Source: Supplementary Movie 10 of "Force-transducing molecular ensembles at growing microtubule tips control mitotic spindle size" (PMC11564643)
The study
The authors rebuild parts of the mitotic spindle from purified proteins and use optical traps, microscopy, simulations and human cells to measure the forces that motors, tip-tracking proteins and growing microtubules contribute.

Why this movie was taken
It shows the "artificial spindle" assay, with no cells. Two 2 µm plastic beads, each in an optical trap, carry stabilised microtubule seeds from which microtubules grow, with minus ends capped by CAMSAP3. Here HSET, a minus-end directed motor, is present (10 nM in the caption; Methods give 20 nM), and the caption lists no EB3. The beads carry a higher density of seeds than in the standard experiment. Tubulin is partly labelled with Alexa 647 and HSET with mCherry; the colour key is not given, so which is magenta, green or blue is unsure. Single-panel confocal movie; 76 frames, clock 00:00 to 01:39 (read as min:s), about 1.3 s apart. Scale bar 2 µm.

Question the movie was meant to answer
With HSET and many microtubules per bead, how do the microtubules and the motor signal behave over time, and does the distance between the beads change?

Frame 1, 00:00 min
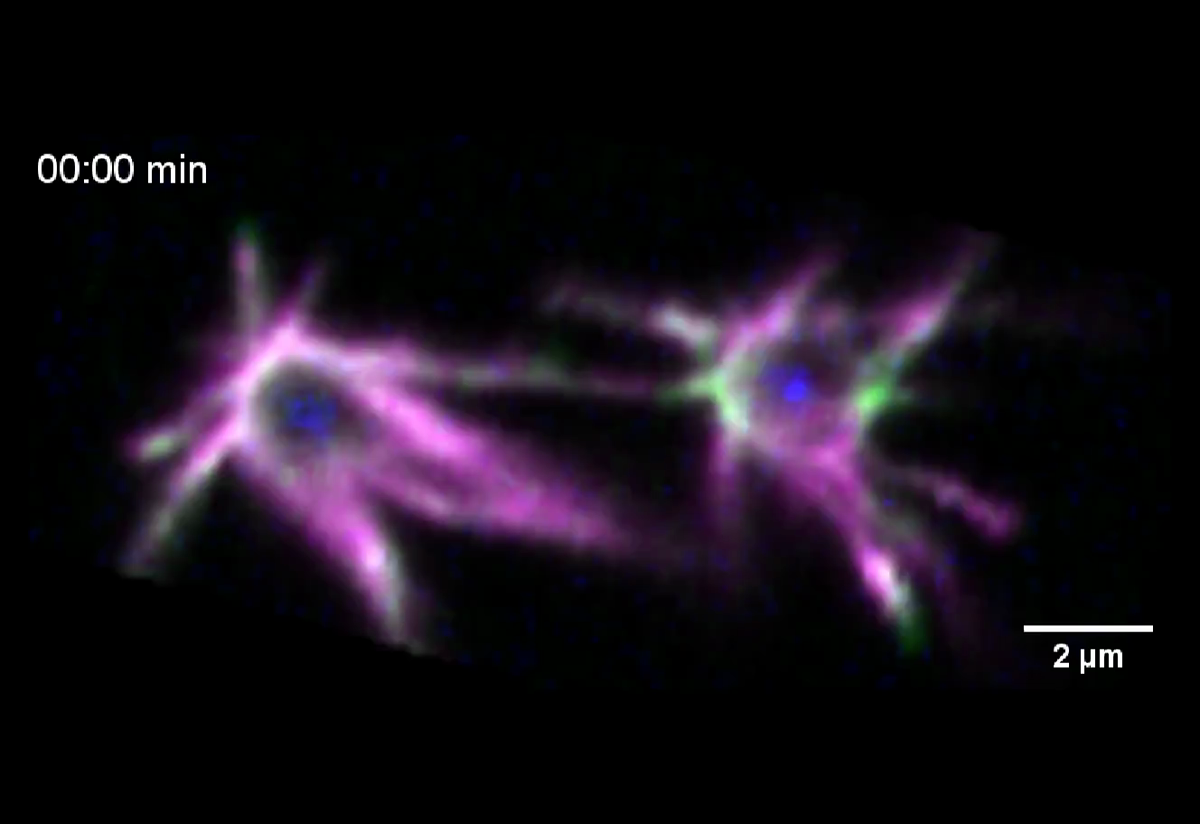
Two trapped beads act as the poles of a minimal spindle. Stabilised seeds on each bead nucleate microtubules whose plus ends grow outward, while CAMSAP3 caps minus ends against growth and loss. Where microtubules from opposite beads overlap antiparallel, HSET can bind one with its tail and step toward the minus end of the other. From other work, this slides them so the poles draw together. Between microtubules of one bead, which lie parallel, the same crosslinking mainly bundles. Microtubules growing against the opposite bead could push outward, so the bead spacing reports which force wins, limited by trap stiffness.

Growth is already well under way. Both beads carry asters of several-micrometre arms, and their centres sit about 7.7 µm apart. The left bead's arms gather into thick bundles, some reaching 4–5 µm toward the partner, which probably reflects high seed density plus HSET crosslinking. One thin bridge spans the gap, but whether it is an antiparallel overlap or a single microtubule touching the other bead is unresolved.

The two main signals overlap along most arms, as expected if HSET coats the lattice. One is relatively enriched at patches on the right bead, and on its long lower arm it runs about 0.6 µm beyond the other. A motor cannot extend past its track, so this signal is perhaps tubulin and the other HSET, unless the arm moved between channels. A single frame shows no force yet.

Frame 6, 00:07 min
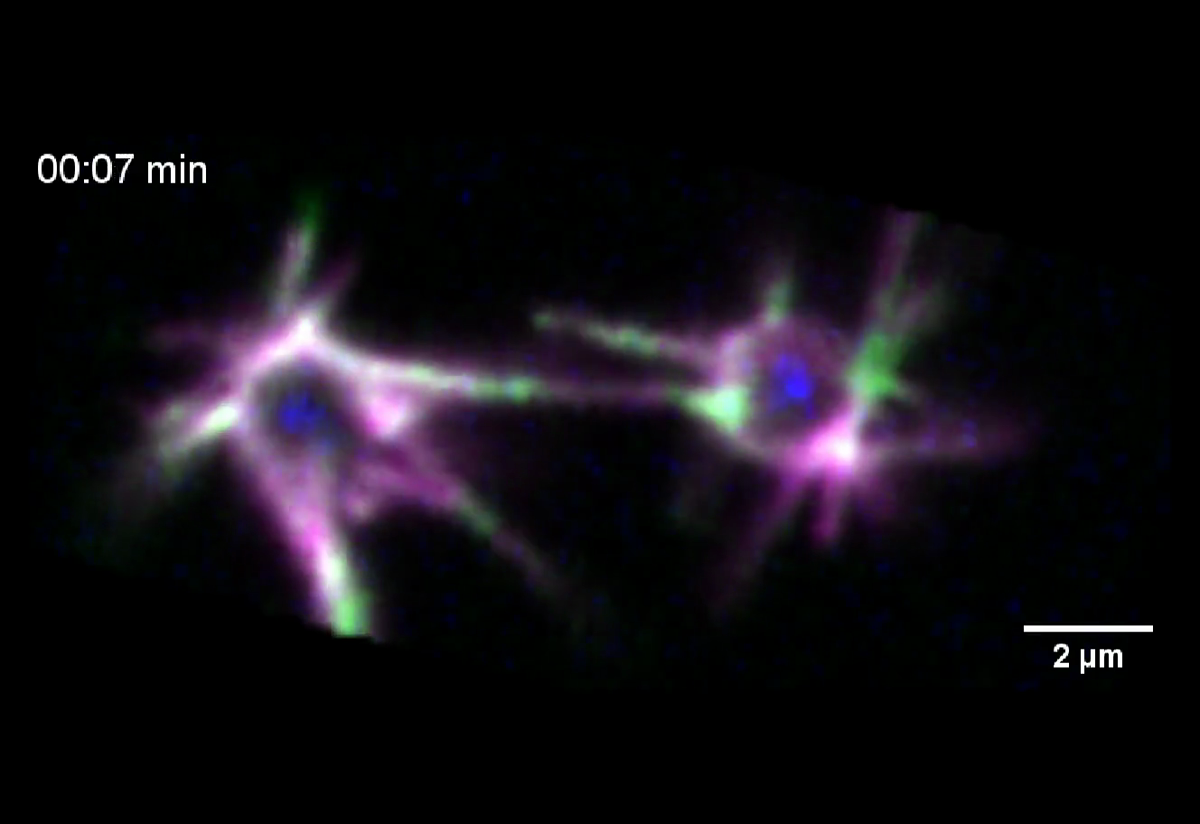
The left bead's thick, partner-facing bundles shorten in this interval. Their 4–5 µm fan pulls back over several seconds to a stub of about 2 µm, leaving one thin filament exposed. That pace, a few tenths of a µm per second, suits plus-end catastrophe and depolymerisation, so HSET crosslinking is not keeping this bundle long. Its blurred edge means some microtubules may instead have tilted out of focus. On the right bead a long lower arm disappears within about 1.3 s, too fast for typical shrinkage, so swivelling of the arm or the bead is likelier.

The bridge survives and becomes stepped, thick to mid-gap and then thin to the right bead. One signal concentrates at this step and where the bridge meets the right bead. HSET walking toward that bead's minus ends could explain the second site, but the key is unknown.

The beads stay about 7.6–7.7 µm apart, so any pull through the bridge is too weak or too balanced to move them visibly.

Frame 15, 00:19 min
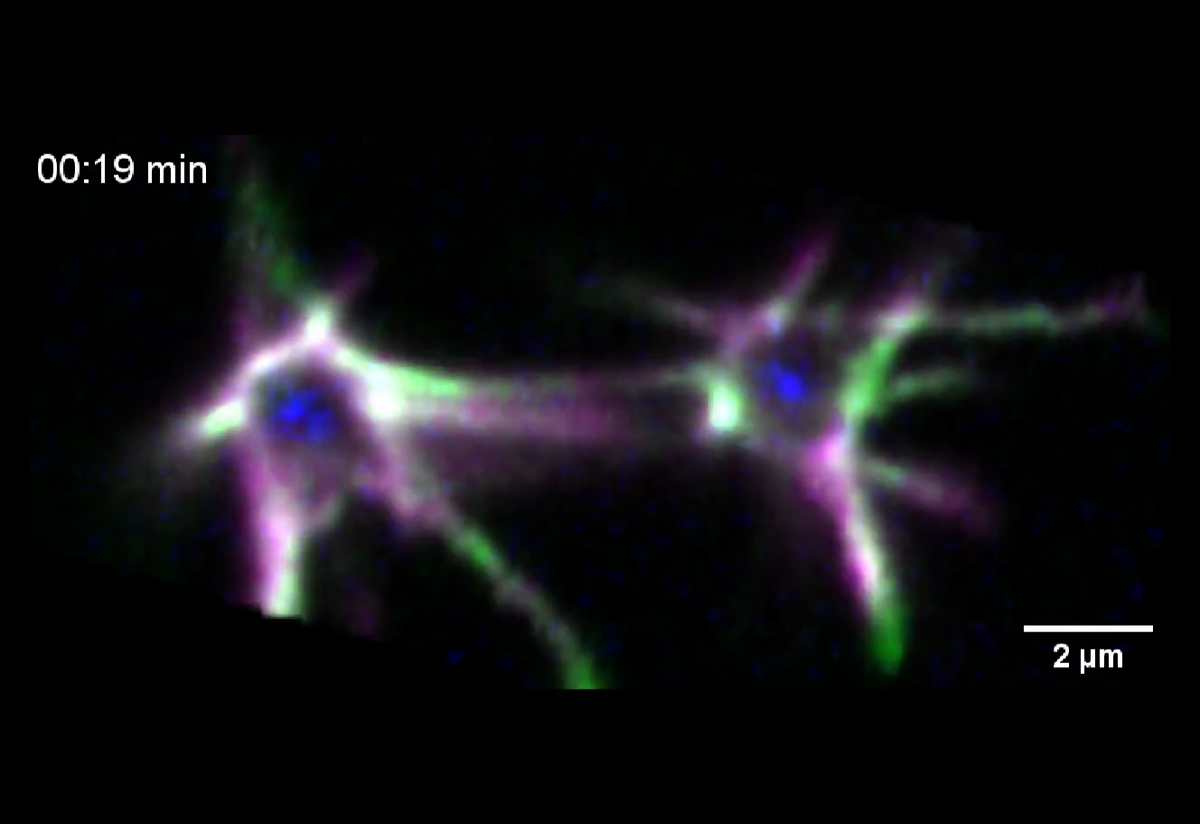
The bridge reorganises without moving the poles. Its strongly labelled thick segment withdraws from mid-gap toward the left bead by about 0.7 µm, nearly all of it by 00:11, while the thin filament still spans the gap. If that signal is HSET, motors could be carrying it, or sliding a short microtubule, toward the left bead's minus ends. Shrinkage of the shorter microtubules fits as well. The patch where the bridge meets the right bead also compacts onto the bead surface.

From 00:16 to 00:19 a broad bundle about 4 µm long spreads toward the right bead, too fast for plus-end growth, so it probably swung into focus. That weakens my depolymerisation reading of the earlier fan's loss. The left bead's lower arms swing together by roughly 10°, mostly between 00:17 and 00:19, as a rotating bead would make them; a long lower arm on the right bead swings too.

Traps resist displacement far more than rotation, and the spacing stays near 7.6 µm, showing no net contraction.

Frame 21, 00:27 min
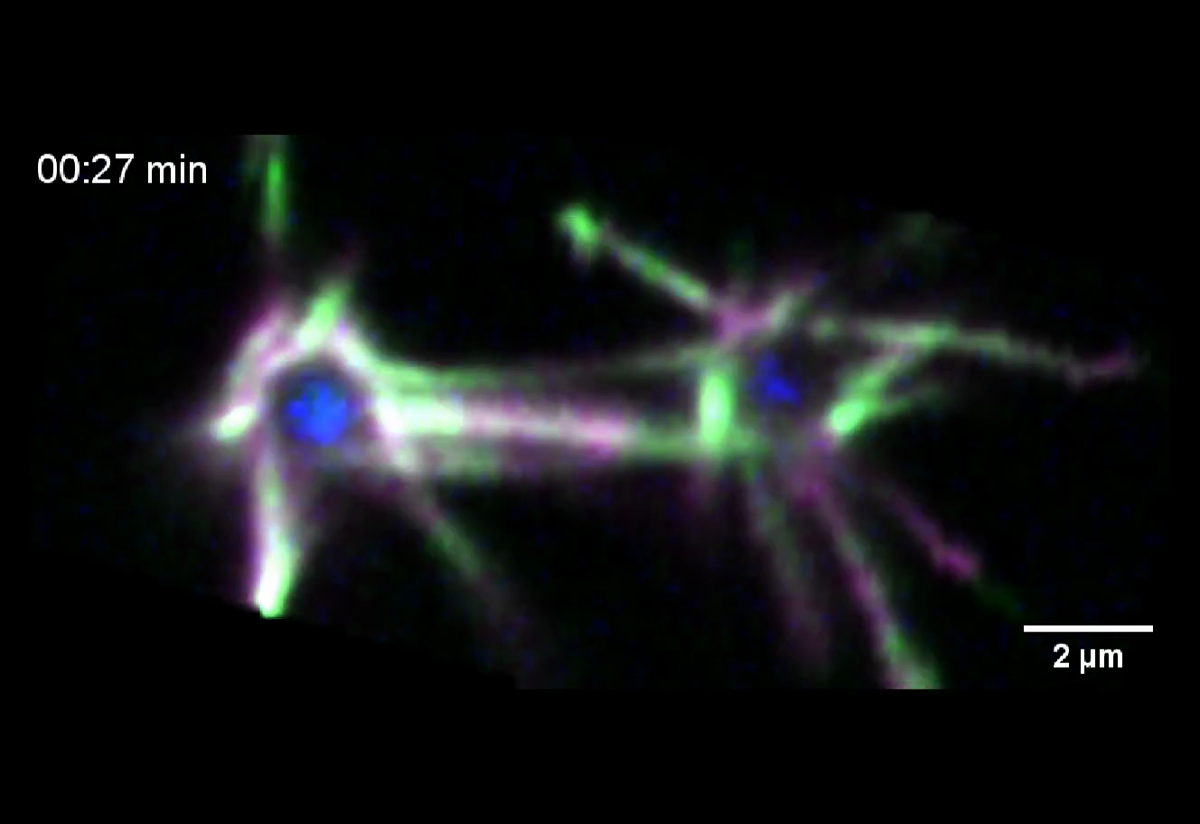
The two poles gain a second bridge and show the first hint of being drawn together. The left bead's broad bundle, which had swung into focus, sharpens between 00:20 and 00:21 while a thin filament becomes visible linking its end to the right bead. This filament brightens by 00:27. It may be a right-bead microtubule crosslinked antiparallel into the bundle, the geometry in which HSET can pull, although a left-bead microtubule reaching across would look similar.

The right bead rotates within about 1.3 s after 00:19: its lower arms splay apart and an arm above the gap swings into focus. Its arms then largely hold their directions, probably because two attachments resist rotation better than one. The densely labelled patch on its inner face lengthens to span both attachments.

The bead outlines edge closer, from about 7.6 to 7.4–7.5 µm. HSET sliding would explain this, but bead rotation or refocusing could shift the apparent centres by as much, so contraction remains provisional.

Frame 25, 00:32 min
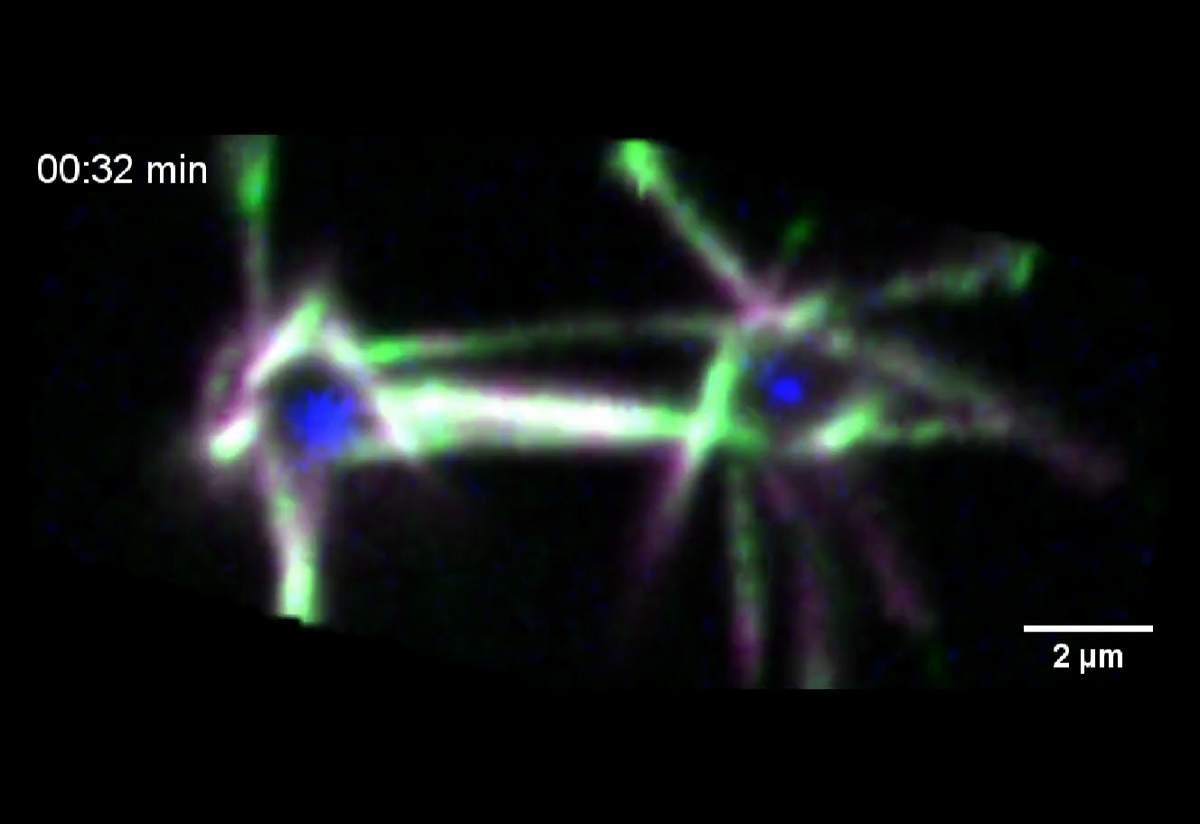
The pull, if there is one, now seems mainly to turn the beads. Between 00:29 and 00:32, mainly by 00:31, the right bead's arms and inner-face patch swing together by about 10°, so the bead rotates almost as one body. The left bead turns by about the same angle in the opposite sense. Both turns move the facing surfaces the same way and carry the main bridge's off-axis attachment on the right bead toward the bead-to-bead axis. Tension in that bridge could produce this torque, though spontaneous rotation remains possible.

Meanwhile the main bridge consolidates: diffuse strands beside it merge into one thick bundle, both signals rise along it, and the thinner bridge separates and straightens. That is too fast for growth, so HSET is probably zippering existing microtubules together, perhaps aided by rotation into focus. The left bead's oblique lower arm fades and may have joined.

The centres stay about 7.4–7.5 µm apart, so the slight approach has not clearly continued, and progressive sliding is not evident.

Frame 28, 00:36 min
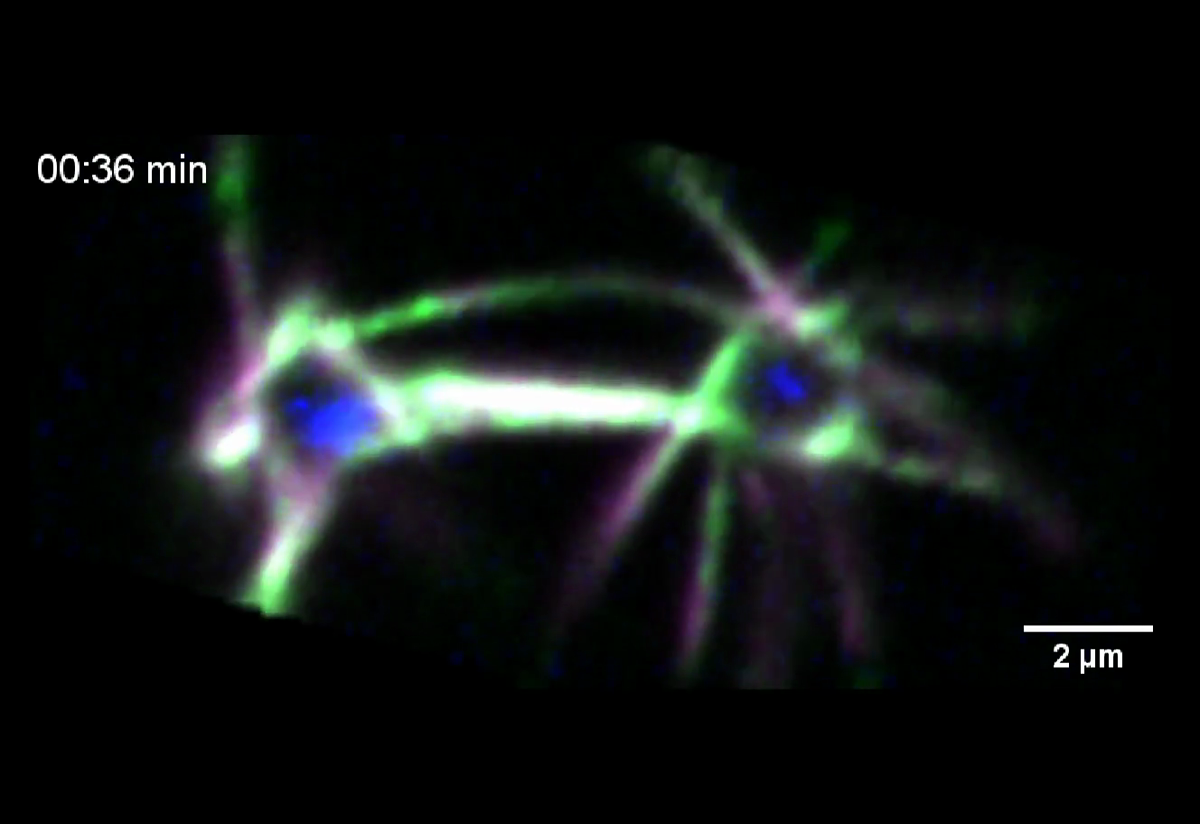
The thinner bridge is now being bent rather than pulled taut. It starts to arch by 00:33 and by 00:36 rises smoothly about 0.6–0.7 µm out of line, so it is not under net tension and weakens my suggestion that HSET was pulling through it. The stout main bridge stays nearly straight, as expected of many crosslinked microtubules.

The right bead keeps turning in the same sense, its arms swinging together by roughly 10°. If the thin bridge is anchored stiffly there, that turn tilts its root outward and would bend it this way. Slack from a slight approach of the beads, or plus-end growth against a bead, could add compression; an arch this shallow needs only about 0.2 µm of excess length. HSET in the main bridge may drive the turn, but that is a guess.

The left bead's two free arms both tip away from its partner, so it is not simply rotating in the plane. The spacing is about 7.3–7.4 µm, a fall of 0.1–0.2 µm in this interval that is of the size the arch needs but close to the measuring error.

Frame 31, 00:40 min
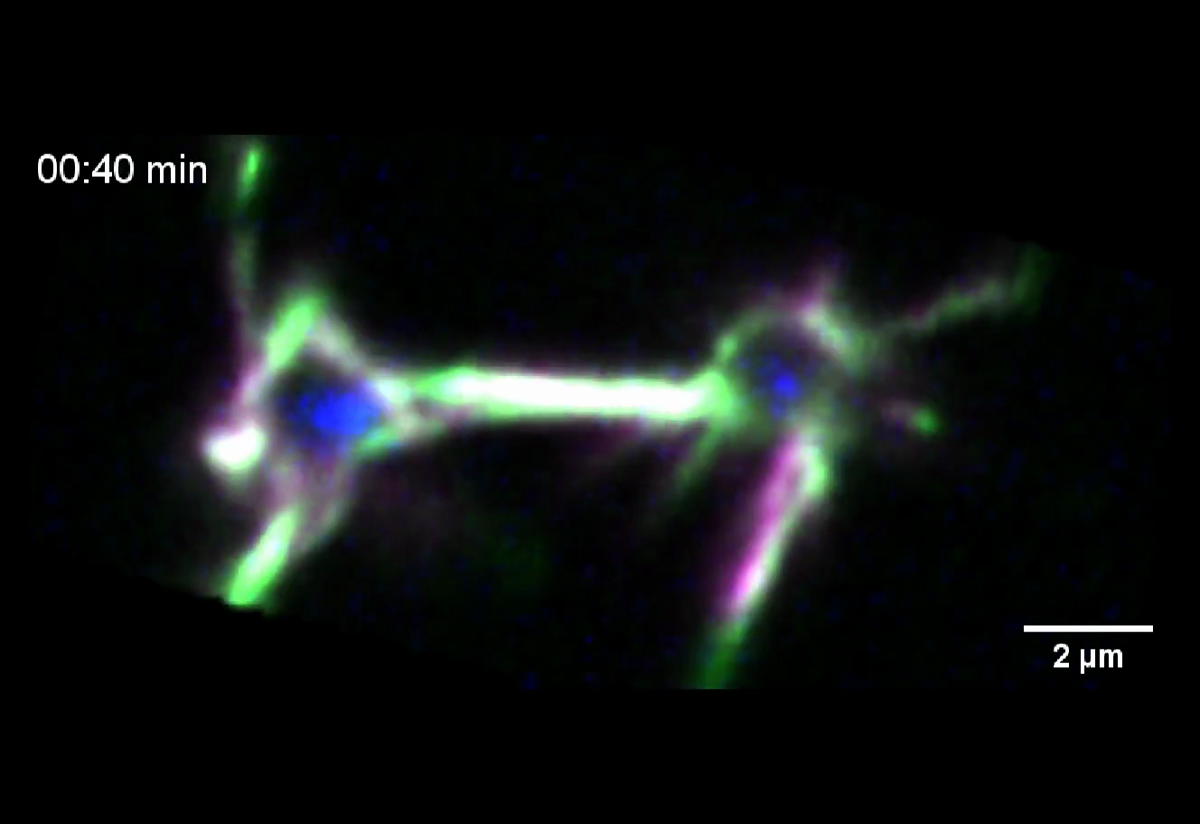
The thinner bridge lets go at the left bead, ending the second link between the poles. By 00:37 the arch is gone and a filament rooted on the right bead points obliquely away from the main bridge, its free end wavy. If this is the same filament, it grew from the right bead and HSET or end contact held it only weakly at its partner. Its outward spring fits release of stored bending energy.

Between 00:37 and 00:39 the right bead turns abruptly: the freed filament and upper arms leave view while lower arms swing and converge, forming one stout bundle by 00:40. Losing the second attachment probably freed the bead to tilt out of plane as well as turn. HSET may be zippering the lower arms, though rotation could simply superimpose them; the bundle's side-by-side signals may reflect movement between channels.

The main bridge stays straight and now meets the right bead closer to the bead-to-bead axis. Spacing has crept down to about 7.2 µm, so losing the thin link did not let the beads spring apart; the main bridge is probably what holds them.

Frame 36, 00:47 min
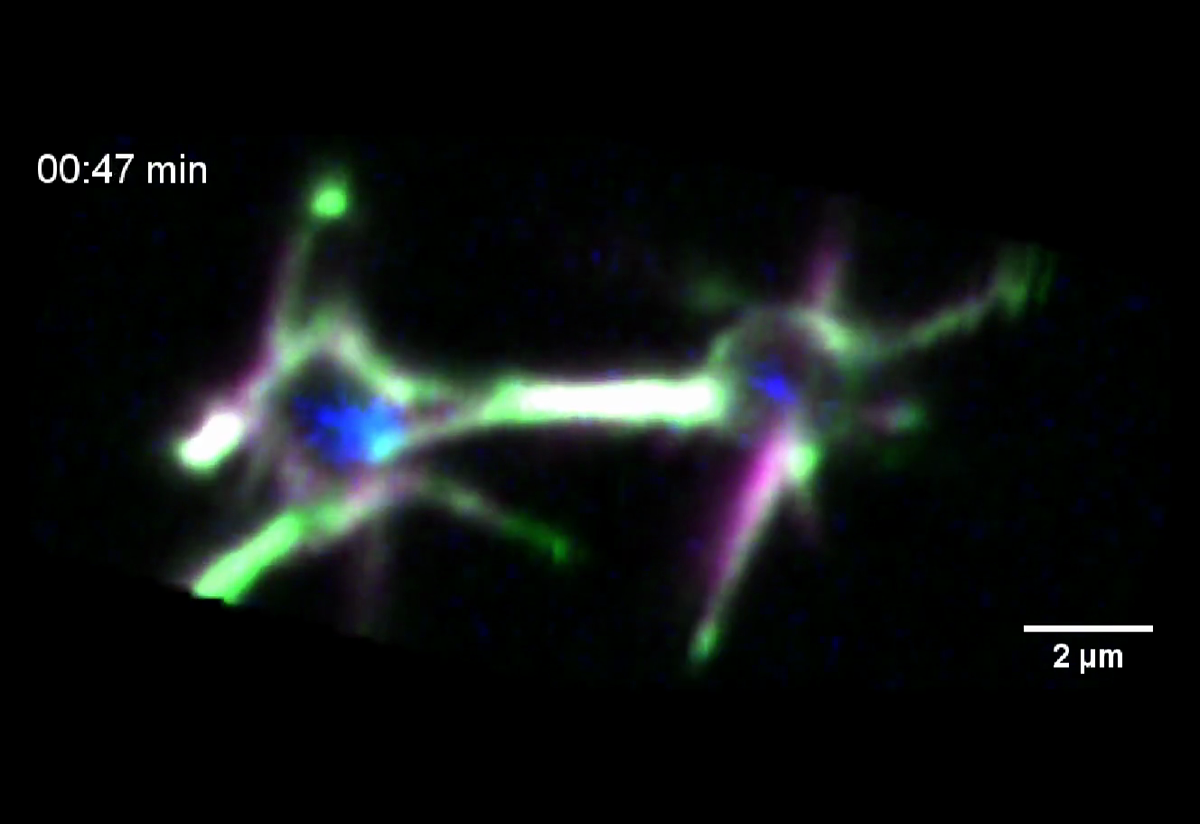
The left pole now does the turning. Its upper arm and lower outer arm both swing about 10–20° in the same sense, the lower one mostly between 00:41 and 00:43. Meanwhile a blurred arm beneath the gap sharpens by 00:43 and lifts slightly the opposite way, so the bead is also tilting out of plane. The bridge apparently allows this movement, while the right bead turns by less than 10°.

The bridge's dense core recedes from the left bead by about 1 µm, with a marked step from 00:45 to 00:47, but its other end stays at the right bead. Plus-end shrinkage of right-bead microtubules, or HSET sliding a short overlap toward that bead, could explain it, as could tilting. Thinner strands still link the core to the left bead.

The lower bundle's side-by-side signals persist on a nearly still bead, so movement between channels was a poor explanation; distinct filaments or a fixed channel offset fit better.

Spacing is about 7.2 µm, some 0.4 µm less than early in the movie. Both bead outlines have moved inward, as they would if the bridge pulled on both traps, but the left bead's tilt leaves contraction provisional.

